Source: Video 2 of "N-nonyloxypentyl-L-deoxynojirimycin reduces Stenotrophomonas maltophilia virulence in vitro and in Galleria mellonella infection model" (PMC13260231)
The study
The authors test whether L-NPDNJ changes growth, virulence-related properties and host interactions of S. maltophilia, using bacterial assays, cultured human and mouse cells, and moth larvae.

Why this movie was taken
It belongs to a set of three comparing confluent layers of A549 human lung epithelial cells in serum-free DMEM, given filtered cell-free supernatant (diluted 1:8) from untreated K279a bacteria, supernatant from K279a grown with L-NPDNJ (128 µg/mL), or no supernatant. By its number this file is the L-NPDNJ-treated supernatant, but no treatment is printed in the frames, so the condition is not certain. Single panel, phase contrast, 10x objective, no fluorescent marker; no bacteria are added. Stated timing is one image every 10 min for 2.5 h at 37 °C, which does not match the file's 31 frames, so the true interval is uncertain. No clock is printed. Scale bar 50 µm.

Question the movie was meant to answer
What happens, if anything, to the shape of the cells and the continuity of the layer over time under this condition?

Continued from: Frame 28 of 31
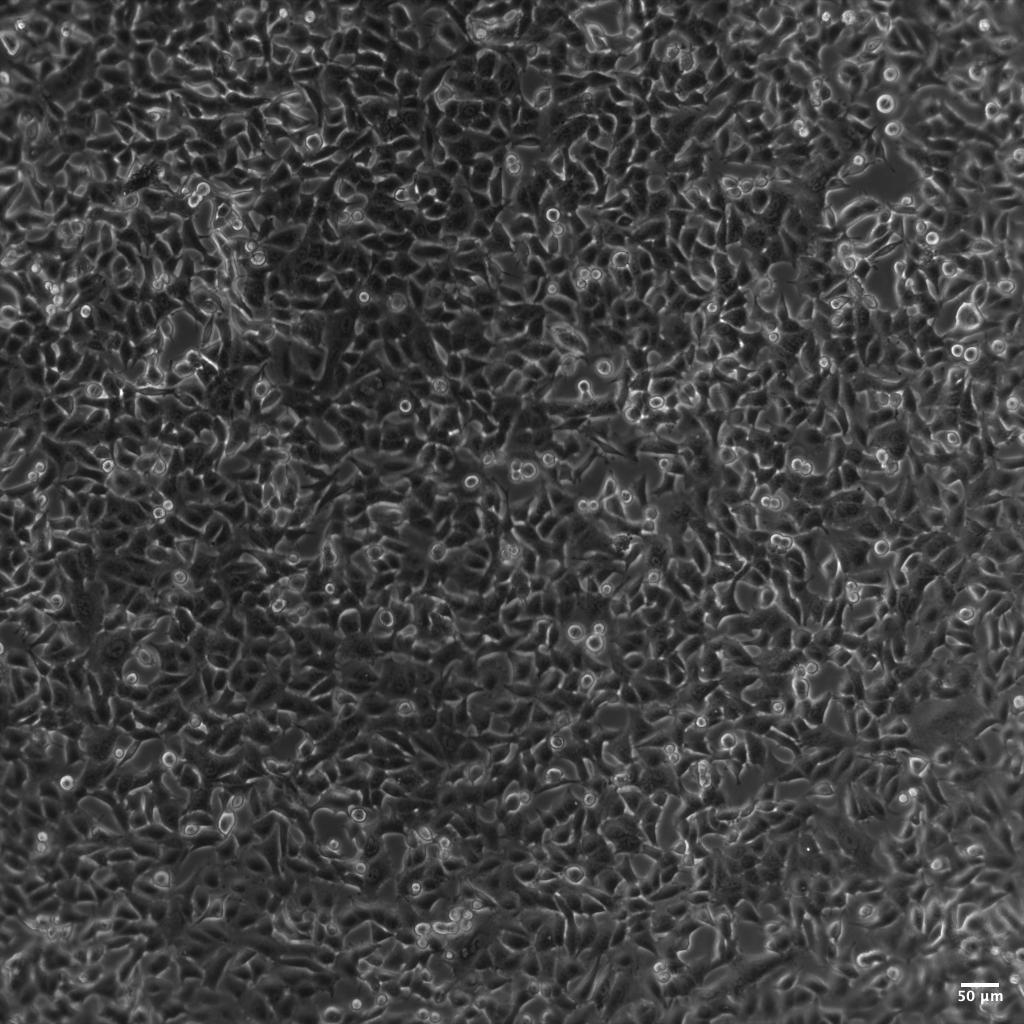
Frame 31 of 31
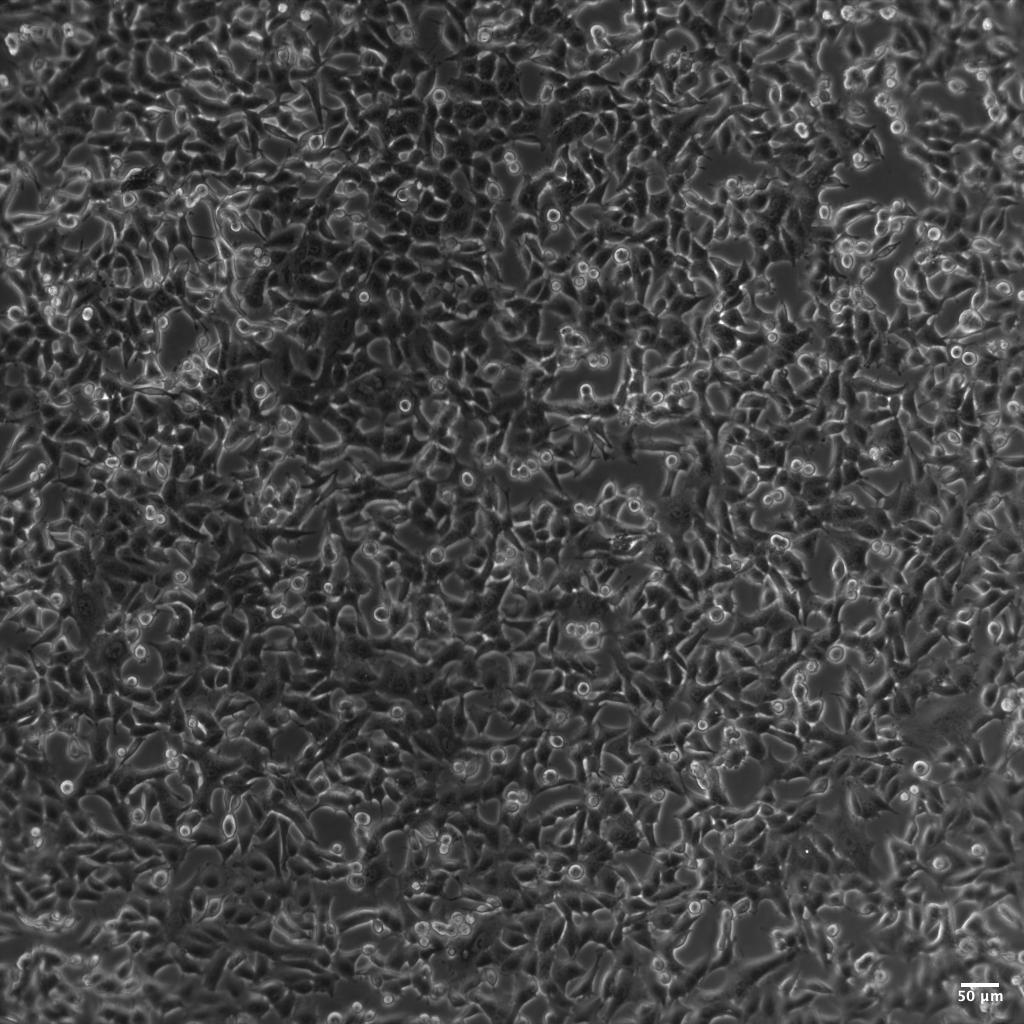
The A549 sheet continues to pull apart, and by the last frame it is becoming a perforated network. The upper-right gap has lengthened as cells above it drew aside, others have opened beside it and toward the corner, and the central gap has broadened into a long cleft. Smaller spaces have multiplied across the sheet, although the upper-left gap has changed little. The openings grow step by step, as expected if tension keeps outpacing weakening adhesion.

Many cells at the rims have narrowed into spindles or arcs but still touch in strands, and few have become free spheres. Matrix contacts therefore probably yield before the remaining cell-cell links, leaving partial retraction rather than wholesale detachment. Mitosis persists: the sphere above the central gap split into two, arguing against general death.

The companion movies place this outcome between the other conditions. At the same frame, cells given supernatant from untreated bacteria have collapsed into strands of bright, rounded cells around large spaces covering roughly 18% of the field, against about 3% here, while cells without supernatant remain a closed sheet. Something in the bacterial medium is therefore the likely cause of the retraction, and if this is the L-NPDNJ condition, its supernatant acts more weakly or more slowly. One field per condition cannot show how reproducible that is.

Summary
A549 cells hold a flat sheet by balancing actomyosin tension against matrix adhesion and cell-cell junctions. Until about frame 13 this balance held: borders stayed continuous, and most shape change was mitosis, with cells rounding, splitting and often respreading. A few cells became lobed or ragged and probably died, and the largest mitotic sphere pinched, blebbed and returned to a single sphere, without disrupting neighbours.

From about frame 14 the cells began to tighten gradually across the field, their edges growing thicker and brighter. A first gap opened near the upper right between frames 18 and 20 and nearly tripled in clear area from frame 21 to 25. By frame 28 gaps were opening at many sites, and by frame 31 the sheet was a perforated network of spindle-shaped and curved cells still touching in strands. This fits tension overtaking weakening adhesion, with matrix contacts probably failing before many junctions; no marker shows either directly.

At 10 min per image, frame 21 is 3 h 20 min and frame 31 is 5 h; if the run lasted 2.5 h, they are about 1 h 40 min and 2.5 h.

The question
The cells kept their shape and continuity early, tightened from mid-movie, then pulled apart. Frames 1, 9 and 13 show the closed sheet, frame 21 the tightening and first gap, and frames 28 and 31 the spread of gaps. Few cells became free spheres, so this is partial retraction rather than wholesale detachment.

The companion movies help explain why. Without supernatant, the layer stays closed through frame 31, so serum-free medium alone is not enough. With supernatant from untreated bacteria, the sheet tightens from about frame 11, and its spaces reach about 3% of the field by frame 24, seven frames before this movie does; they end near 18%, with many cells rounded. This movie's intermediate outcome fits weaker or slower activity after L-NPDNJ, assuming all three share one interval and start point. Secreted proteases are the leading candidate: in other work they round and detach A549 cells and degrade matrix proteins, and StmPr1 also cuts E-cadherin (PMC7053507). No movie measures them, however. L-NPDNJ could have lowered secretion or bacterial growth, since 128 µg/mL is half the inhibitory concentration listed for K279a, or acted on the human cells if carried over. Each condition is one field, and the treatment is not printed.

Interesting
First, division continued as the sheet opened, with pairs still forming after gaps appeared. The medium may weaken adhesion without stopping the cell cycle (fairly sure). Live-dead dyes, a cell-cycle reporter and mitotic counts across all three conditions would test this.

Second, the first gap opened beside the remains of a cluster of round cells present at frame 1 and altered through frames 9 and 17. Rounded or dividing cells may leave weak spots, but this is one site and could be chance (low confidence). Tracking many gap origins against earlier rounding, with and without mitotic arrest, would help.

Third, tightening was gradual and widespread, but gaps spread within a few frames, suggesting a threshold in adhesion for separation rather than a late start of the damage (moderate confidence). Against the untreated-supernatant movie, tightening here lags by about three frames but gap spread by about seven, so a weaker supernatant may mainly delay crossing that threshold. Varying supernatant dose, adding a serine protease inhibitor or using StmPr1/StmPr2 mutants should shift gap spread if proteolysis sets it; a myosin inhibitor should slow opening if tension drives it. Imaging paxillin and E-cadherin would show which adhesion fails first.

